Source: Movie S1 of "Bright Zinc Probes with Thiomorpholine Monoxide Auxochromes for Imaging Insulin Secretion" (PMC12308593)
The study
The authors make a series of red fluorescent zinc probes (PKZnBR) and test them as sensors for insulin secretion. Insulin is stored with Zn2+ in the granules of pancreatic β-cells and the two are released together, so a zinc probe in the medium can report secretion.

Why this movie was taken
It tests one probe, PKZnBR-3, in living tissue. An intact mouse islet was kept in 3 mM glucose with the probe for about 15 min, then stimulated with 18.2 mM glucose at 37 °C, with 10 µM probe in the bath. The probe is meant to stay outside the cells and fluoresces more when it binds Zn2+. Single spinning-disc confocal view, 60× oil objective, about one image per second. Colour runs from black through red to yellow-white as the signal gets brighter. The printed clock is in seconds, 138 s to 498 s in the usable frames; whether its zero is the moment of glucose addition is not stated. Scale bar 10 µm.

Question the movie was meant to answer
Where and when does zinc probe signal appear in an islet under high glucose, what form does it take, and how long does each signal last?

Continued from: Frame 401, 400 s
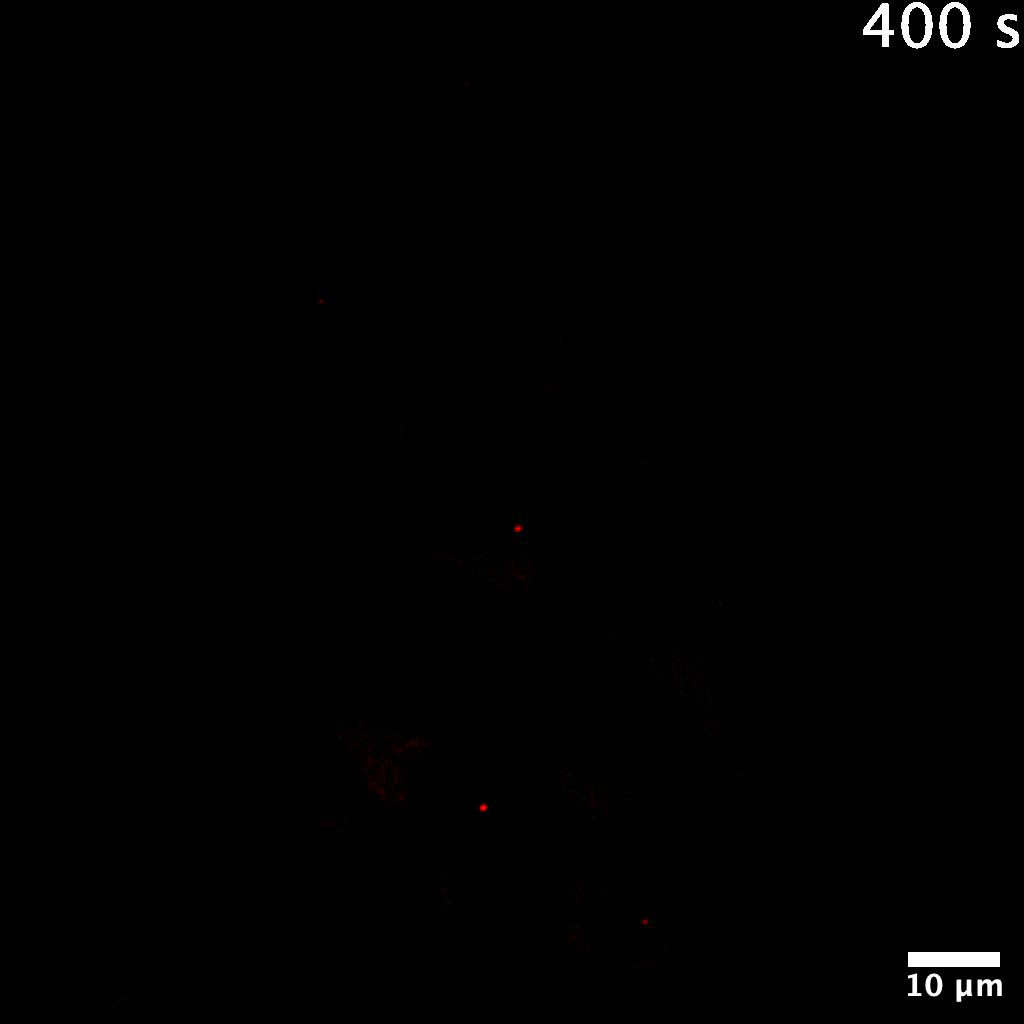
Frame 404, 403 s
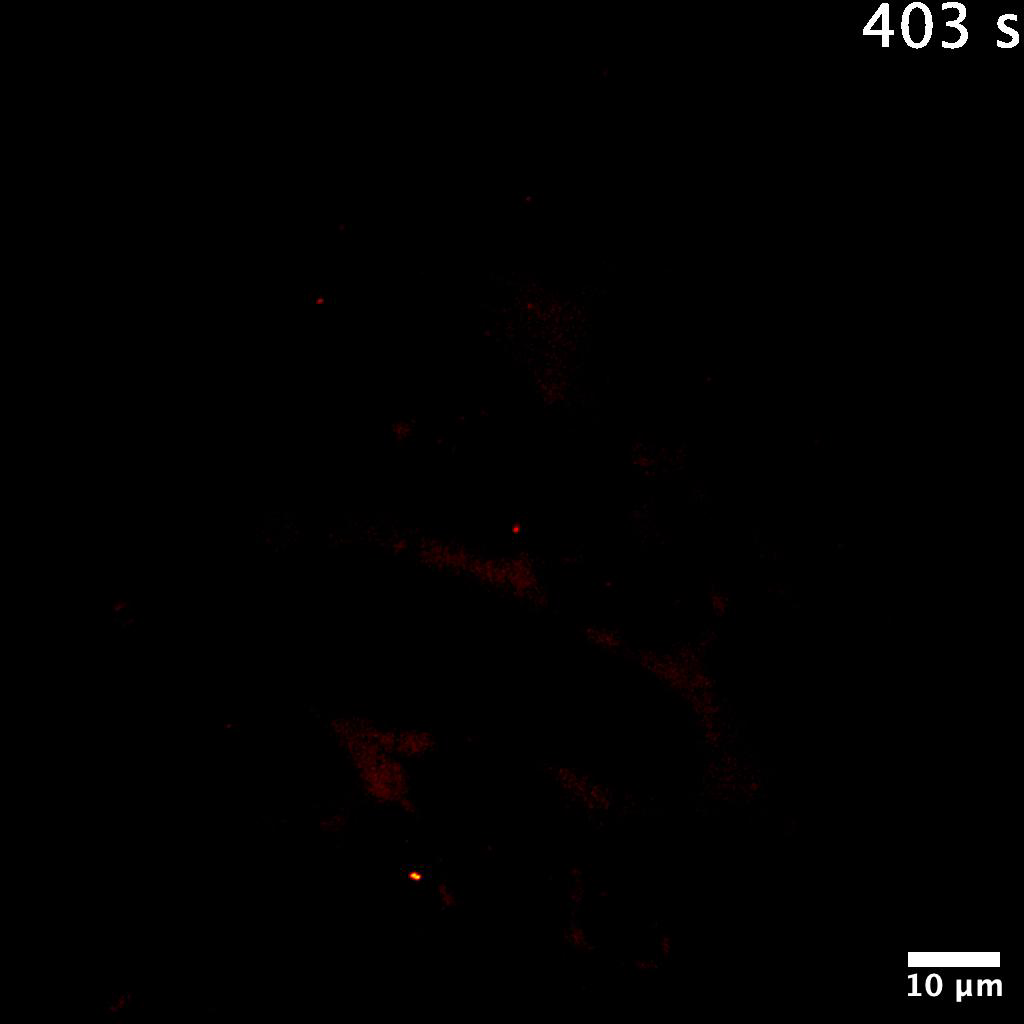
The islet's release cannot be followed through this whole interval: at 401 s all standing signal is almost lost, and at 402 s wedges, blobs and every release site are invisible together, before they return by 403 s. A complete one-second blackout of the tissue must be an imaging loss, not zinc leaving it. On either side of it the lower part keeps secreting. A site flares at the lower edge at 401 s, and both the site right of the lower-left wedge and the lower-right site, lit at 400 s, are gone when the tissue reappears brighter than it was at 400 s, so their zinc probably dispersed.

A new, much brighter site is present about 7 µm below the lower-left wedge at 403 s. It is elongated, a little over 1 µm long, and slightly two-lobed, so two neighbouring granules may have fused almost together, or one large release may have spread along a cleft. Displacement during the exposure could also stretch it.

The upper-left site, now about 34 s old, and the one above the long wedge reappear in place, fitting slowly dissolving cargo or trapped probe. The latter is no brighter than at 400 s, but while detection is still recovering its zinc content cannot be judged.

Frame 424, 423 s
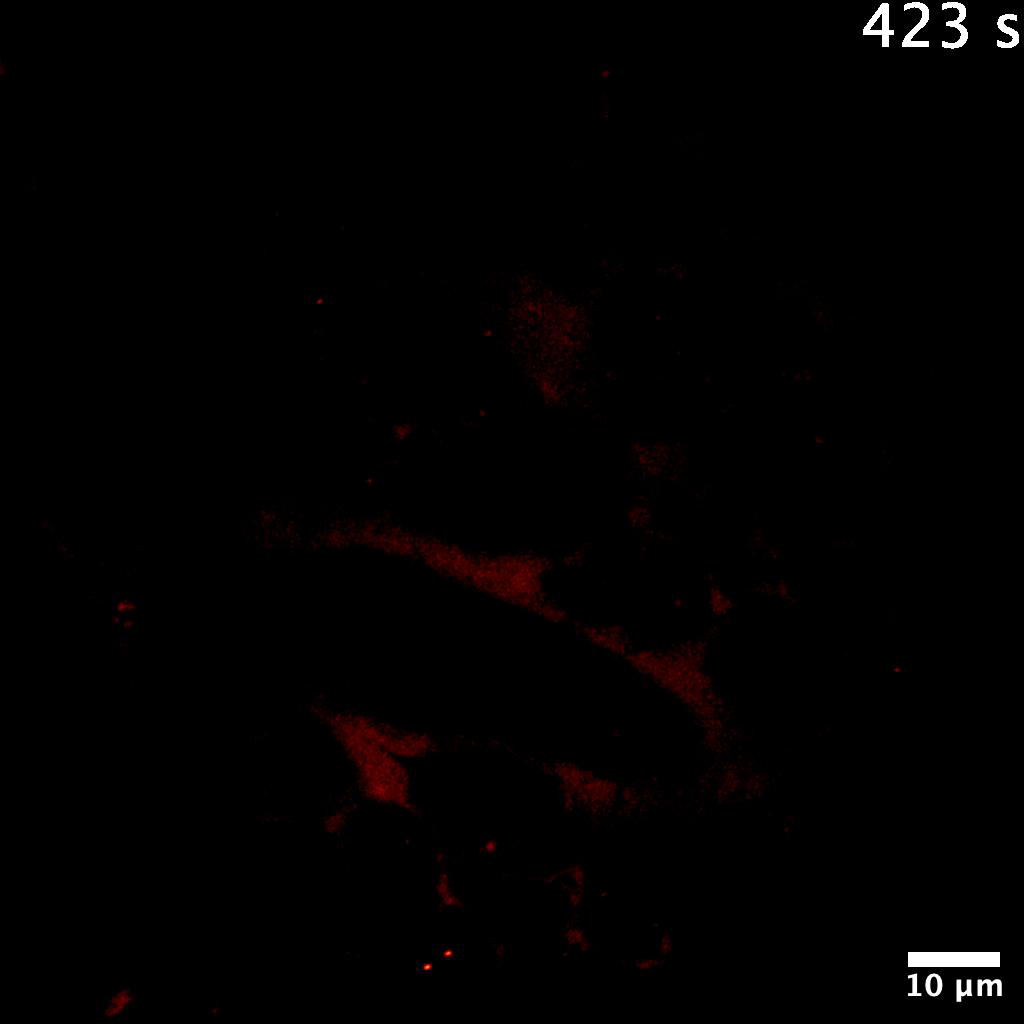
The islet's lower part keeps secreting, with successive sites releasing zinc and mostly clearing within seconds. The elongated site at 403 s is gone by 406 s; another bright site flares farther right at 413 s and is gone by 416 s. Two weaker sites light at 420 s, then a pair about 2.5 µm apart at the lower edge at 423 s, probably a few granules fusing in one β-cell or adjacent cells. Release also returns at the right edge by 404–406 s and at a new position there at 416 s, whose signal is faint by 420 s but still visible at 423 s.

The site above the long wedge brightens again by 405 s, so its zinc had not run out at the blackout. By 410 s it is gone, with a weaker site about 1.5 µm away. The upper-left site, now about 54 s old, suggests trapped probe or very slow dissolution.

The lower-left wedge recovers its earlier brightness by 405 s, but the long and upper wedges and the outside blobs regain only half or less. Weaker detection or a changed focal plane there could hide dim sites. The wedges dip at 413 and 420 s and then recover, again favouring detection or focus over pooled zinc.

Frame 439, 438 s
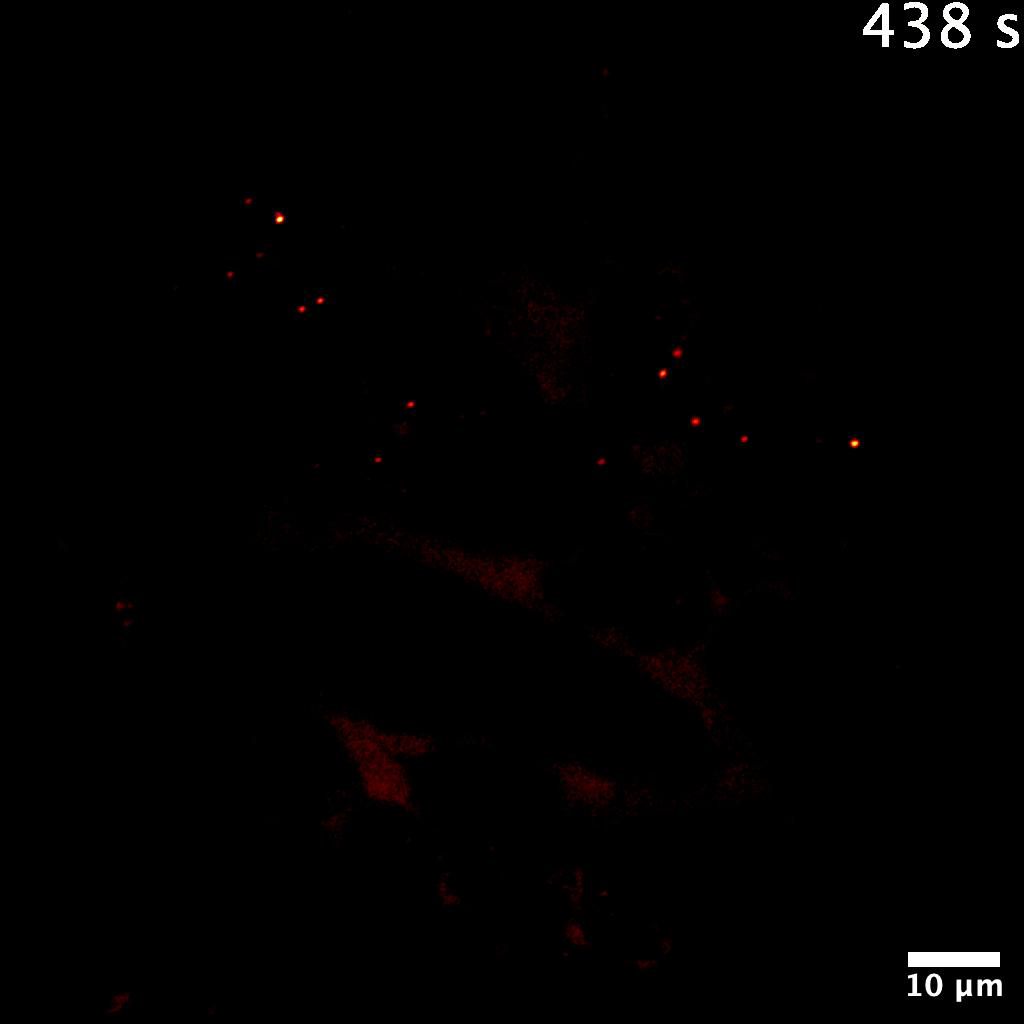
The islet's upper half abruptly resumes release after a near-silent spell. By 438 s about a dozen sites have lit since 436 s, spread over nearly 70 µm from the upper left, past the triangular junction, to the right side. That span must include several cells, and their release falls within about two seconds. A Ca2+ rise shared by neighbours is therefore likely, perhaps through gap junctions, although Ca2+ was not imaged and independent cells resuming together cannot be excluded. The lower tissue does not join in, so this is regional rather than islet-wide.

Before the volley, release was sparse. The lower-edge pair cleared by 426 s, and a site below the patch right of the lower-left wedge stayed bright through 430 s but was nearly gone by 433 s.

The old upper-left site, now about 69 s old, brightens sharply in place at 432 s. Trapped probe or slow dissolution alone, as I suggested at 423 s, would not do that, so repeated release there is likelier.

The wedges dim during the volley, so they still show no pooled zinc.

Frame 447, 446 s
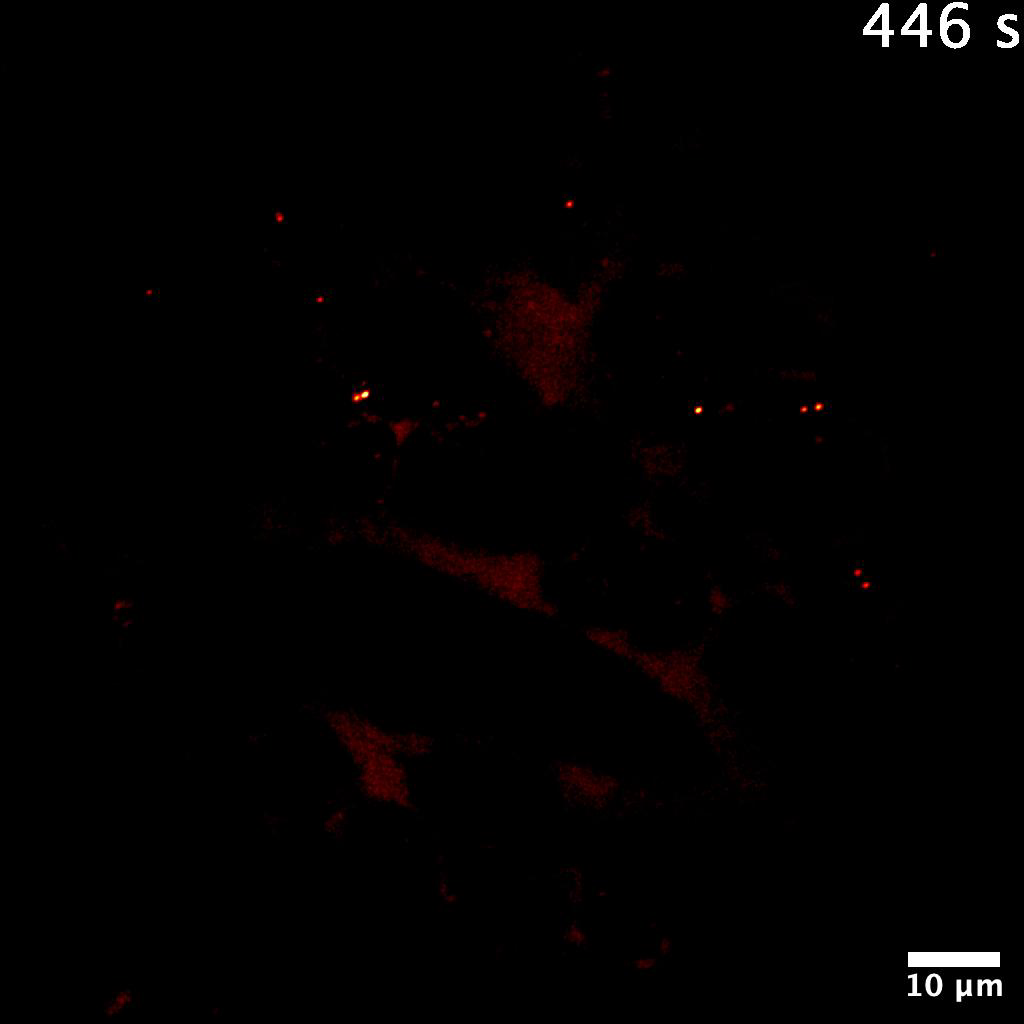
The islet's upper-half volley becomes a sequence of local bursts. Most of the 438 s sites are dark by 441 s. Meanwhile, at 440–441 s, about ten new ones light in a row roughly 13 µm long beside the triangular junction. The row is about as long as one β-cell is wide, so a single cell, or two sharing a border, probably fired a Ca2+-driven burst into the clefts that meet there. Most of the row fades by 443 s, but a second bright site joins its brightest member, about 1 µm away, and the pair stays lit through 446 s. A nearby granule probably fused at a release hot spot, or into the first granule.

At the right margin, three sites at 445 s are replaced within a second by two close pairs and a single site, so release there clears quickly. Lone sites near the lower-left wedge at 441 and 442 s show the lower tissue is not silent.

The old upper-left site, now about 77 s old, dims again. The junction patch brightens and dims with the wedges, so its signal cannot be credited to the burst.

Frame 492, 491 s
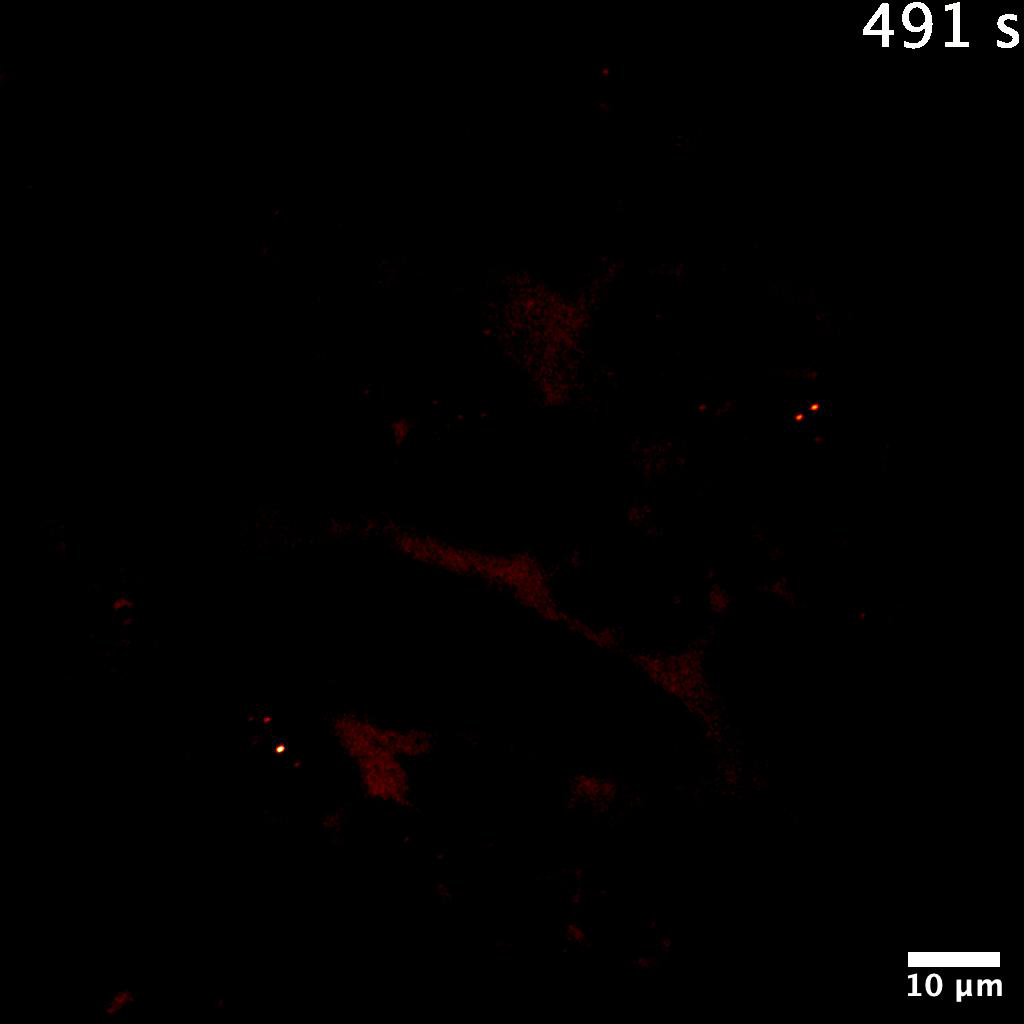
The islet's upper half runs down its volley and falls back to sparse release, while the lower right margin fires several sites in turn between 450 and 454 s. About seven upper sites are lit at 454 s, but most are dark by 461 s, and through 484 s only isolated sites appear. The longest-lived upper-left site fades until it is no longer clearly visible from about 470–476 s, roughly 100 s after it first lit. A fallen Ca2+ rise or fewer release-ready granules could cause this lull.

Release recurs at particular places. Beside the triangular junction, a site reopens at 474–475 s at the position of a bright member of the 440 s row and is dim by 484 s. A right-side pair opens at 490 s within about 1 µm of the 446 s pair after apparent darkness. These look like membrane hot spots.

Left of the lower-left wedge, a site that opens at 456 s fades in place over about 35 s, as slowly dissolving cargo would. By 491 s a brighter one opens 2.5 µm away, probably the same β-cell or its neighbour still secreting.

The wedges hold or brighten slightly through 461–468 s as release falls, again without tracking it.

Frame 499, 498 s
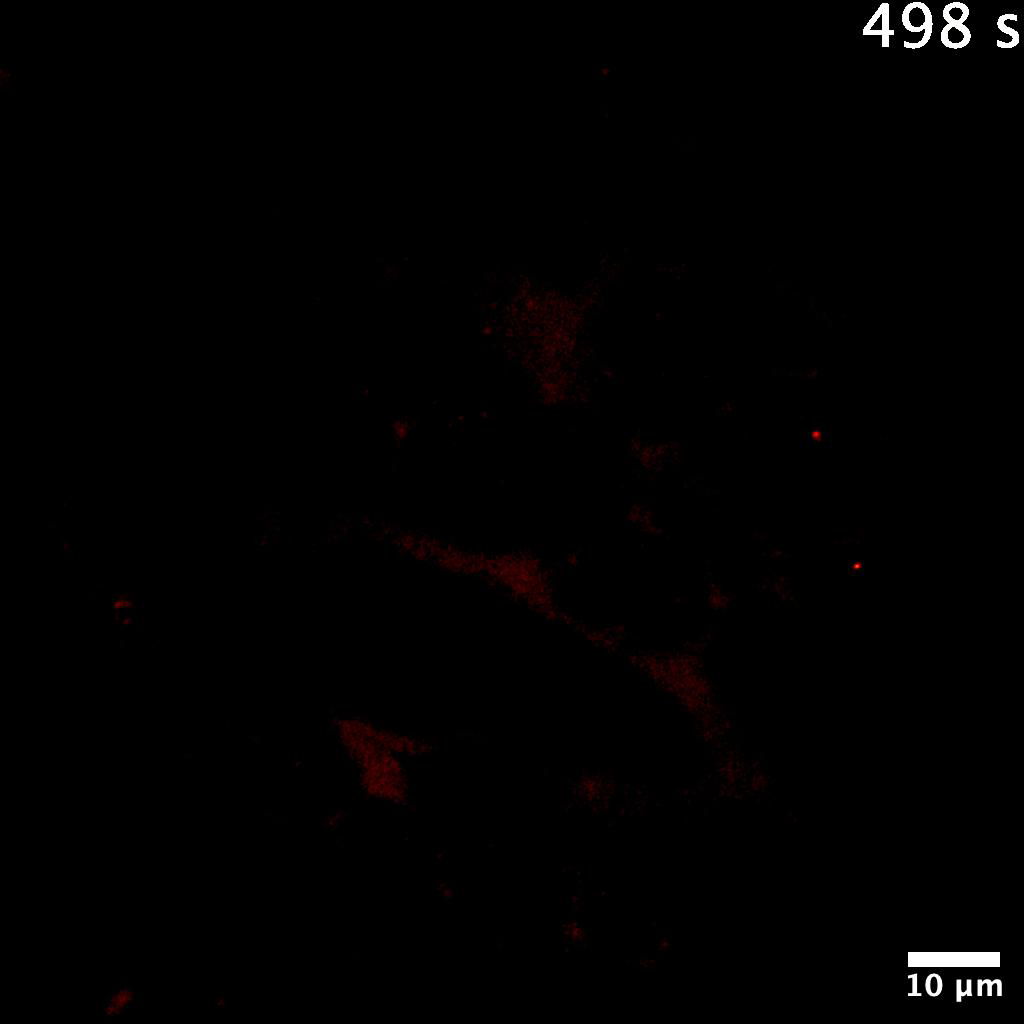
The islet ends the movie still secreting, as sparse releases that mostly clear within one or two seconds. The bright site left of the lower-left wedge dims sharply by 492 s and is gone by 493 s, unlike its neighbour that faded over 30 s, so retention differs even between nearby sites. The right-side pair is dark by 492 s, yet another site opens about 2 µm away at 493 s and vanishes within a second.

Single sites follow at the lower edge at 496 s and the right margin at 497 s, both gone a second later. At 498 s two more light on the right. One flares where a faint spot already sat, about 3 µm from the pair, suggesting repeated release at a membrane hot spot.

The wedges brighten and dim without tracking these events, so the movie's best evidence for secretion remains the brief local sites, with insulin inferred from zinc. Continued release makes complete granule exhaustion unlikely.

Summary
Islet β-cells store insulin with Zn²⁺. Glucose metabolism closes K-ATP channels, Ca²⁺ enters and granules fuse, and PKZnBR-3 outside the cells should brighten in the released zinc. From 138 s this islet produced compact, shifting zinc signals, consistent with fusion of single granules or small groups. About ten sites fired within one cell-sized area at 217 s, and activity alternated between regions through 244 s. After a short lull near 253 s, bursts resumed at 260–262 s. Bright onsets then fell from about 55 per 10 s near 230–248 s to about 10 per 10 s after 340 s. At 436–438 s the upper half abruptly resumed, with about a dozen sites across nearly 70 µm and a tight row at 440 s, so granules were not lastingly exhausted. Sparse release continued to 498 s. Imaging failed briefly, with a complete blackout at 402 s, and much of the standing signal returned at half strength or less, so some late loss of sites may be detection. Wedges beside a long dark body brightened early and later fluctuated without following bursts. They probably mark probe in interstitial or perivascular space; slow pooling of zinc cannot be excluded.

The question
The movie answers this partly. Zinc signal appears mainly as spots of about a micrometre or less in the tissue between the wedges and the islet's outer edge. Fewer sites lie beyond the dark body, and none of about 820 bright onsets lies inside it. Sites are also scarce within 4 µm of the wedges (about 4% of onsets at 212–394 s, in about 17% of the tissue area). Some lie along apparent cell borders. Spots occur singly or in bursts (217, 260–262, 438–441 s) until the end. About 60% stay visible for no more than 2 s, 10% for at least 10 s and 6% for at least 20 s; one position stayed lit for roughly 100 s (369 to about 470 s) with rebrightening, apart from the blackout. One-second sampling limits the short durations. Glucose dependence and response delay remain unanswered: there is no usable low-glucose baseline, and the clock's zero is unstated.

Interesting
1. Some positions release repeatedly. One long-lived site rebrightened at 432 s, a junction site of the 440 s row reopened at 474 s, and a right-hand pair from 446 s reopened at 490 s within about 1 µm. Across the movie, 41% of bright onsets were followed later by another within 1 µm, against 28% when positions are shifted by 1.5–3 µm. These may be membrane hot spots (moderate confidence). In other work fusion in mouse islets is targeted to the capillary face (PMC4079948), so the quiet beside the wedges is unexpected if they are perivascular. Imaging with ELKS or RIM2 and vessel basement membrane labelled could test both points.

2. Neighbouring sites clear zinc differently. Three sites across 7 µm, lit together at 261–262 s, lasted about 7, 14 and 50 s. The difference is well supported, its cause is not: cargo dissolution, fusion pore behaviour, confinement, repeated release or trapped probe. Imaging a granule cargo reporter and extracellular dextran, with a zinc chelator added, could separate these.

3. Release is coordinated over short distances. Onsets within a second of each other are two to three times commoner than chance up to 10 µm apart, and nearly at chance by 25–40 µm, so the usual unit looks like one cell or a few neighbours. The 436–438 s volley spanned several cells but spared the tissue beyond the dark body. Gap-junction coupling within one region could explain it (low confidence, one event). Simultaneous Ca²⁺ imaging, with and without connexin 36, would test it.

